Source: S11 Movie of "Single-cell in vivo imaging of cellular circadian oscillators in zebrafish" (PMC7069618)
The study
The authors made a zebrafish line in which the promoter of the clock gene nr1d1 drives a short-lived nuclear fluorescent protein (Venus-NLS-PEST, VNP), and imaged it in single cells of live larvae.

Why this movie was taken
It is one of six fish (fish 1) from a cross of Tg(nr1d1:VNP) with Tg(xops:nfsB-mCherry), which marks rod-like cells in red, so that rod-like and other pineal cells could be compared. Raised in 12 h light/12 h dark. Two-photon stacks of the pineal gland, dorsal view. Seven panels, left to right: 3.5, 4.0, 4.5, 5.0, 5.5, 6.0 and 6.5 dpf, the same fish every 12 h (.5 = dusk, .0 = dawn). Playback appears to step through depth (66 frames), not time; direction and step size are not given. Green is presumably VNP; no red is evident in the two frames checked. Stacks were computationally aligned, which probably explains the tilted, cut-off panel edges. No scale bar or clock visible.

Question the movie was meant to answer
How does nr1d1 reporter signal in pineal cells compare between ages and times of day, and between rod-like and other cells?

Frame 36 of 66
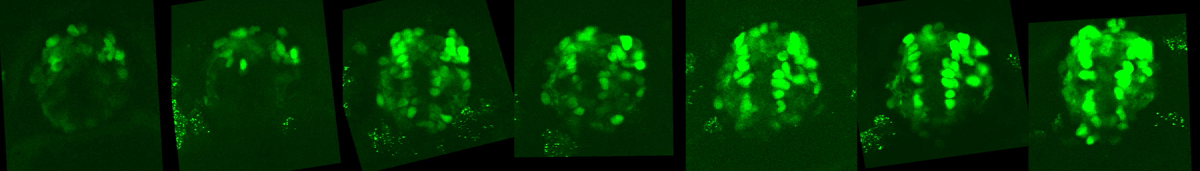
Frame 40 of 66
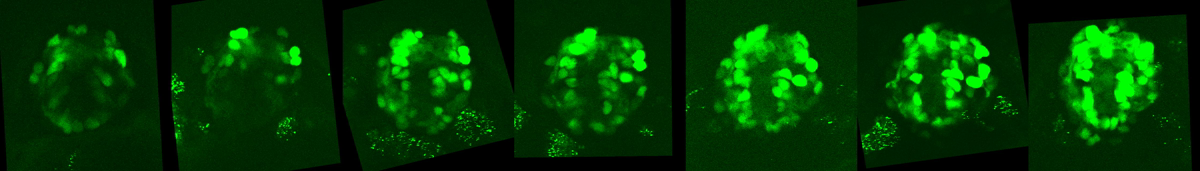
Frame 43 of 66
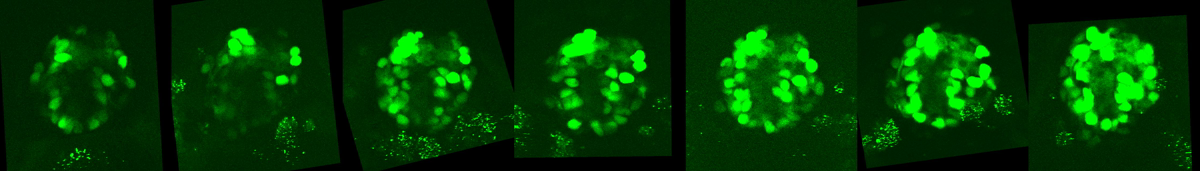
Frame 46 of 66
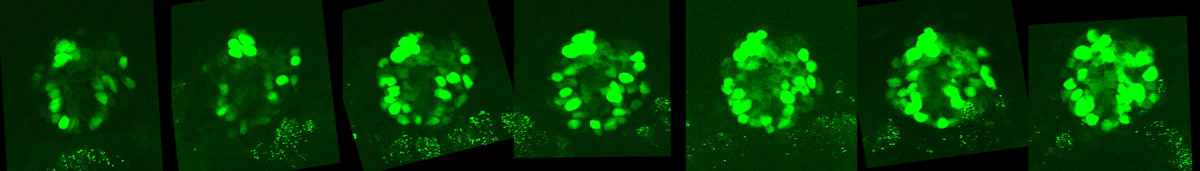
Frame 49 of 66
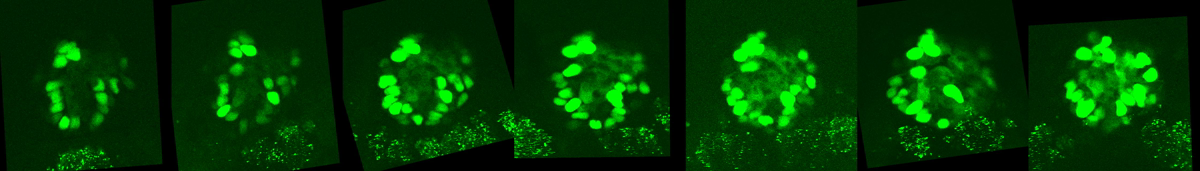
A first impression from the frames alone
Opposite changes in neighbouring pineal cells over the same night. Seen: between 3.5 dpf dusk and 4.0 dpf dawn, the compact end group and a few lateral cells become much brighter, while much of the remaining perimeter looks equal or dimmer in the same sections. A uniform change in laser power, gain or tissue clarity cannot raise some cells and lower others. Inference: a daily fall in most cells may coincide with a steep developmental onset in a few, or the early strong cells may peak near dawn or have slower reporter turnover. The study expects a rhythm plus a developmental rise; opposite signs in cells of one gland would suggest the two are weighted differently per cell. Unmatched depth remains a real alternative, because part of the faint 4.0 dpf perimeter sharpens by frame 46.

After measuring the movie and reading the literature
Some pineal cells brighten overnight while neighbours dim
In this young zebrafish's pineal gland, 12 of 39 linked cells gained clock-reporter light overnight and 9 lost it, a mix the paper already plots for this set of fish, although part of the dimming visible in the movie comes from unmatched depth.

What cannot be settled comes first. Strict linking of nuclei kept only 11 cells for the night in question (3 up, 1 down). Only 1 of 5 other movies clearly repeats the mix. The constant-dark fish was too noisy to act as a negative control. The cause in individual cells was not tested.

In this clock reporter the zebrafish pineal gland brightens from day to day, and most cells are brighter at dusk than at dawn. The first reader saw some cells brighten from 3.5 dpf dusk to 4.0 dpf dawn while much of the ring looked dimmer. The contrast is there at those frames, but the two stacks are not matched in depth. The left and right mid ring peak three to four sections later at 4.0 dpf, and are then at least as bright as before (189 to 206; 176 to 212). Dimming that survives is in the posterior ring (201 to 125) and left lateral cells (84 to 65). The anterior clump is clipped at both ages, so its rise cannot be sized.

After non-rigid registration, 39 nuclei could be linked: 12 up, 18 flat, 9 down. With registration reversed, 10 were up and 6 down of 36. Falls gather in the night steps of this fish: 38 of 184 links over three nights against 5 of 178 over three days. Random linking errors would not follow the clock. A uniform change in gain cannot give both signs, and falling cells were not more often in columns with pigment speckle (3/9 and 5/9 against 9/18 and 11/18 for flat cells). A more tolerant test found 15 of 85 down, but its rises are biased by its own window and are not used.

The authors already give the explanation: a daily rhythm added to a developmental rise that differs by cell type. Fig 3f plots the six fish of this set; from 3.5 to 4.0 dpf the rod-like mean more than doubles, the other mean hardly changes, and single lines go both ways. Fig 3d shows one example cell falling over this night. Fig 4 puts phases of oscillating pineal cells near dusk at 5 dpf in two fish, which disfavours opposite phases but does not test 3.5-4.0 dpf. That the risers here are rod-like is inference, because the movie has no red signal.

Position in the gland is the one element not found in the paper. It is not supported: anterior 4 up, 1 down of 15 and posterior 8 up, 8 down of 24, with bright cells elsewhere in other fish. The finding is partly real, partly depth mismatch, and already published.

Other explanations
1. Depth mismatch: explains left and right mid ring (peaks 3-4 sections later and at least as bright), not posterior ring 201 to 125 or left lateral 84 to 65. As sole cause about 10%; as contributor shown.
2. Wrong links or cell movement: fewer than half of nuclei linked, and strict links too few; but it would not concentrate falls in night steps (38/184 vs 5/178). About 5% as sole cause.
3. Opposite phase (some cells peaking near dawn): Fig 4d puts phases of oscillating pineal cells mostly around ZT5-15 in two LD fish at 5 dpf, text R = 0.86 and no phase difference between clusters. Not tested at 3.5-4.0 dpf. About 3%.
4. Slower reporter turnover in some cells: no test possible here; could blunt a fall. About 2%.
5. Local pigment shading: tested; speckle in the column of 3/9 falling, 9/18 flat and 3/11 rising cells on the lower-frame side, and 5/9, 11/18, 6/11 on the other side. Falling cells are not more often under speckle. Small counts, so not excluded for single cells such as the posterior ring.
6. Uniform gain, power or clarity as sole cause: rejected by mixed signs at like depth (frames 35-47: 7 up, 4 down of 18).

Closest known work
PMC7069618 (source, opened): nearest; same fish set, same step, same per-cell divergence and same explanation. What is left as new is only where in the gland the two kinds of cell lie, and that is not established here. PMC546037 (opened by search words): per3-luc zebrafish, developmental rise and gradual onset of rhythm, but whole-larva luminescence. PMC4009245 (opened by search words): review of pineal clock development; the passages returned show no single-cell comparison. PMC4958332, PMC5147766 (abstract openings only, not opened): pineal rod/cone fate; blocking the pineal clock.

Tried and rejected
Rigid shift only (best 3 px, correlation 0.68): not enough for single cells. Window-maximum rises: biased (20 of 85 false rises in the shifted copy). Strict 4 px links: underpowered (11). Constant-dark S19 as negative control: too noisy. Red channel for rod-like identity: absent. Pigment over falling cells: not enriched. One robustness run returned no output and was rerun as a check.

